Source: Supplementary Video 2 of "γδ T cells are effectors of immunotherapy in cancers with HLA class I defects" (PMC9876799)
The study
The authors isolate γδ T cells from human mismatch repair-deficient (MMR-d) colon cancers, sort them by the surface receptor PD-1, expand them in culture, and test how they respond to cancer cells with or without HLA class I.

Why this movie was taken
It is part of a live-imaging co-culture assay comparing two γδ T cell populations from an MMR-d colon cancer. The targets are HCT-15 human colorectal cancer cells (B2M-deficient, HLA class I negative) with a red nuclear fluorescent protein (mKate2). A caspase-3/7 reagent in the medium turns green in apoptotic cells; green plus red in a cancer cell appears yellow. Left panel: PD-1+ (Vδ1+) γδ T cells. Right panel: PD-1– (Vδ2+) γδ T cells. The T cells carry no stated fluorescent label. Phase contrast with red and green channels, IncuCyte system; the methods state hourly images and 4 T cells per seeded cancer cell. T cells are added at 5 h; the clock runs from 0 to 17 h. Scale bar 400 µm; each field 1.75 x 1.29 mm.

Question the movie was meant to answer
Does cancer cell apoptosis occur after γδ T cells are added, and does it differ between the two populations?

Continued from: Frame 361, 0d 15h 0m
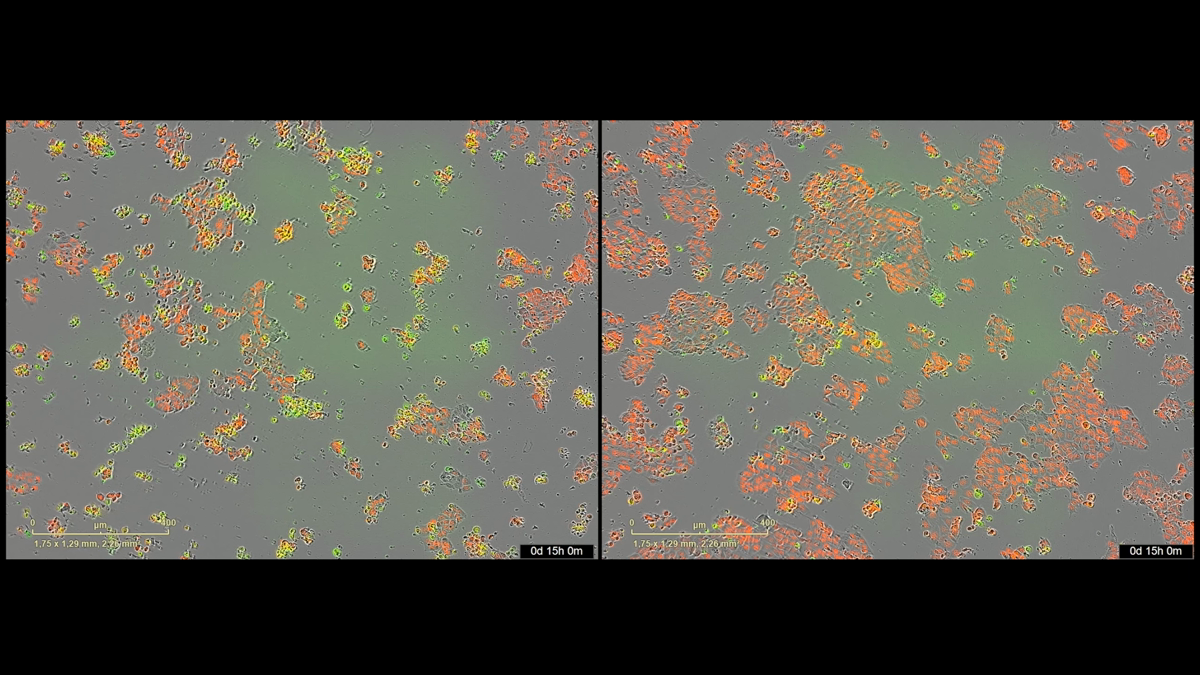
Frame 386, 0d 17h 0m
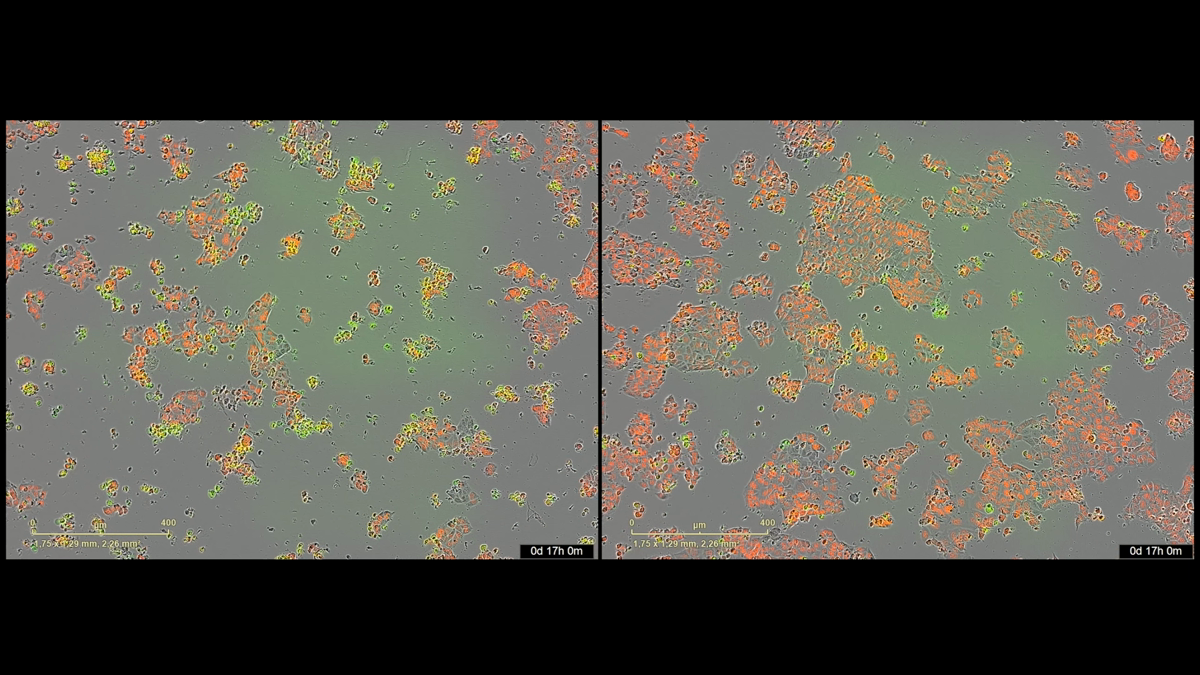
HCT-15 cells in the PD-1– well are still losing cohesion locally, twelve hours after T cell addition. An island near the well's edge, a largely joined sheet at 15 h, had frayed into rounded cells along its free side by 16 h and separated further into clumps by 17 h. Most fragments keep mKate2 and few show caspase-3/7 signal, so weakened adhesion under tension may precede death here, although earlier repair shows that rounding can reverse. A small spread group above has also bunched up, while the adjoining large island and the broad central sheet remain flat and joined.

In the PD-1+ well, many clumps remain caspase-positive, including cells along an upper island's flank, but several islands still hold spread, negative cells.

The movie therefore supports wider apoptosis with PD-1+ Vδ1+ cells: caspase-positive area rose until about 8 h in both wells, then levelled off about three times higher here. It supports faster killing less well, because loose T cells became dense about an hour later in the PD-1– well, roughly matching its delay. It cannot separate the effect of PD-1 status from that of Vδ subset, and unequal T cell contact may contribute.

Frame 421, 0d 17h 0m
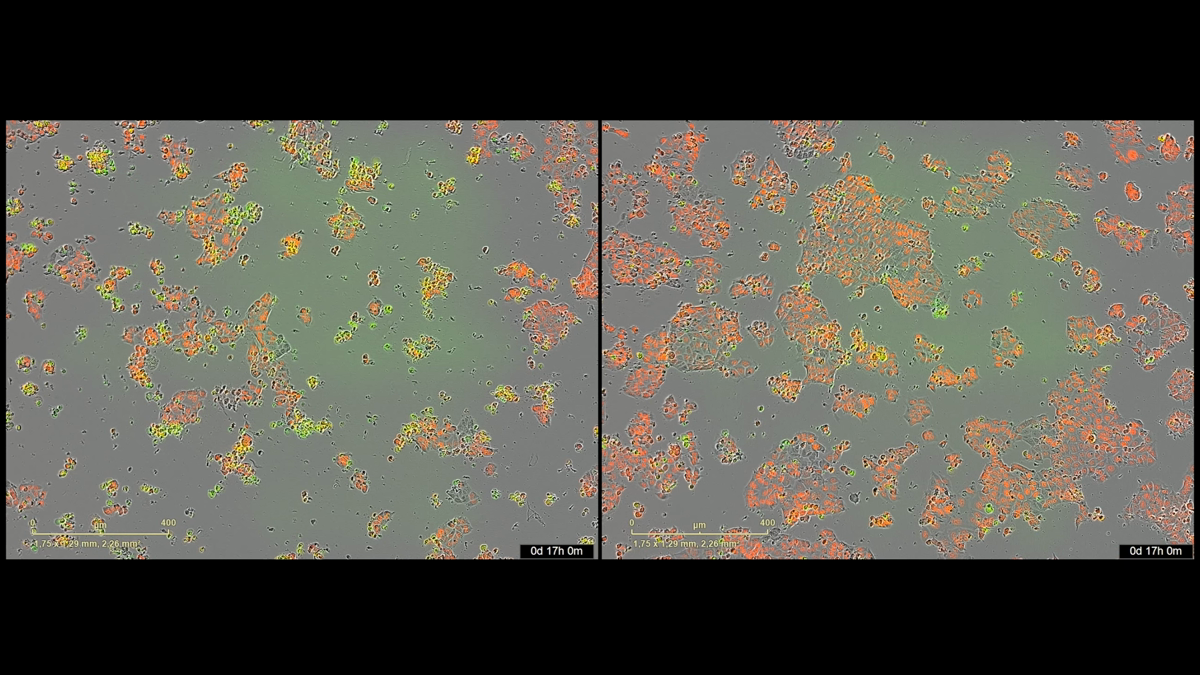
The co-cultures show no new behaviour here: the clock stays at 17 h, and every cancer island, small round cell and caspase-3/7-positive cell keeps its place and signal, so this is the final hourly image held on screen. It cannot show whether killing has ended.

The held endpoint does add evidence that does not depend on the caspase reagent. HCT-15 cells were similarly abundant in both wells at the start, but now broad sheets remain mainly in the PD-1– well, while the PD-1+ well holds mostly shrunken clumps with wide bare gaps. Contraction, detachment and death probably all contribute, together with less net growth.

Within the PD-1– well, one elongated island has caspase-positive cells clustered along one flank while its upper part stays flat and negative, so killing remains local. Neither well lacks T cells, so some late background death cannot be excluded.

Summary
HCT-15 cells lack HLA class I, and γδ T cells can recognise targets without it, in other work through TCR and NK-type receptors. Contact can trigger perforin/granzyme or death-receptor killing; which route acts here is not shown. From 0 to 4 h, HCT-15 cells formed cohesive, motile islands in both wells without distinct caspase-3/7 signal. T cells were plainly present by 5 h, but loose T cells reached similar density in the PD-1– well only at 6 h. In the PD-1+ well, caspase signal overlapped mKate2 in small clusters and island edges at 5 h, and some islands had collapsed into rounded, positive clumps by 6 h. In the PD-1– well, apoptosis was sparse at 5 h and rose at 6–8 h, mainly in small groups and margins. Positive area levelled off from about 8 h in both wells, about three times higher in the PD-1+ well. Some PD-1– islands loosened, but one closed its cleft by 14 h. From 4 to 17 h, mKate2-covered area fell by about a third in the PD-1+ well and did not fall in the PD-1– well, where broad, flat sheets persisted. Neither population killed everything.

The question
Yes: cancer cell apoptosis rises after T cell addition in both wells, and it is wider with PD-1+ Vδ1+ cells. The 0–4 h frames show comparable, caspase-negative targets; 8, 13 and 17 h show a lasting difference, with caspase/mKate2 overlap and loss of mKate2-positive area agreeing. The difference in onset is weaker evidence for faster killing, because T cells became dense about an hour later in the PD-1– well. The movie answers clearly for these two fields, but only partly as a general comparison. It shows one field per population, without a well lacking T cells. PD-1 status and Vδ subset differ together, T cell contact may be unequal, and dying T cells could contribute mKate2-negative signal.

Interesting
1. In both wells, some cancer cells rounded and lost cohesion before caspase signal appeared; a PD-1– clump had bunched up by about 7 h but became strongly positive only at 10 h. Yet the PD-1– island that split at 8 h respread by 14 h. In other work, tumour cells can repair single perforin hits and die after several (PMC8410835), so attack here may cause injury that some cells survive. Moderately sure of the sequence, unsure of the cause. Test: minute-scale imaging with calcium and membrane-damage reporters, with and without perforin or caspase inhibition.

2. Small clusters and margins died first, while broad sheets resisted, even with small round cells apparently on top. Cohesion may limit access or recognition. Fairly sure of the pattern. Test: label T cells, measure contacts against island size, and loosen junctions.

3. Loose small cells in the gaps were densest at 5–6 h in the PD-1+ well and at 6 h in the PD-1– well, then thinned by 17 h, by about a quarter and nearly half. T cells may gather on targets, die or leave focus. Low confidence, because focus varies between time points. Test: label and track T cells with a separate viability dye.

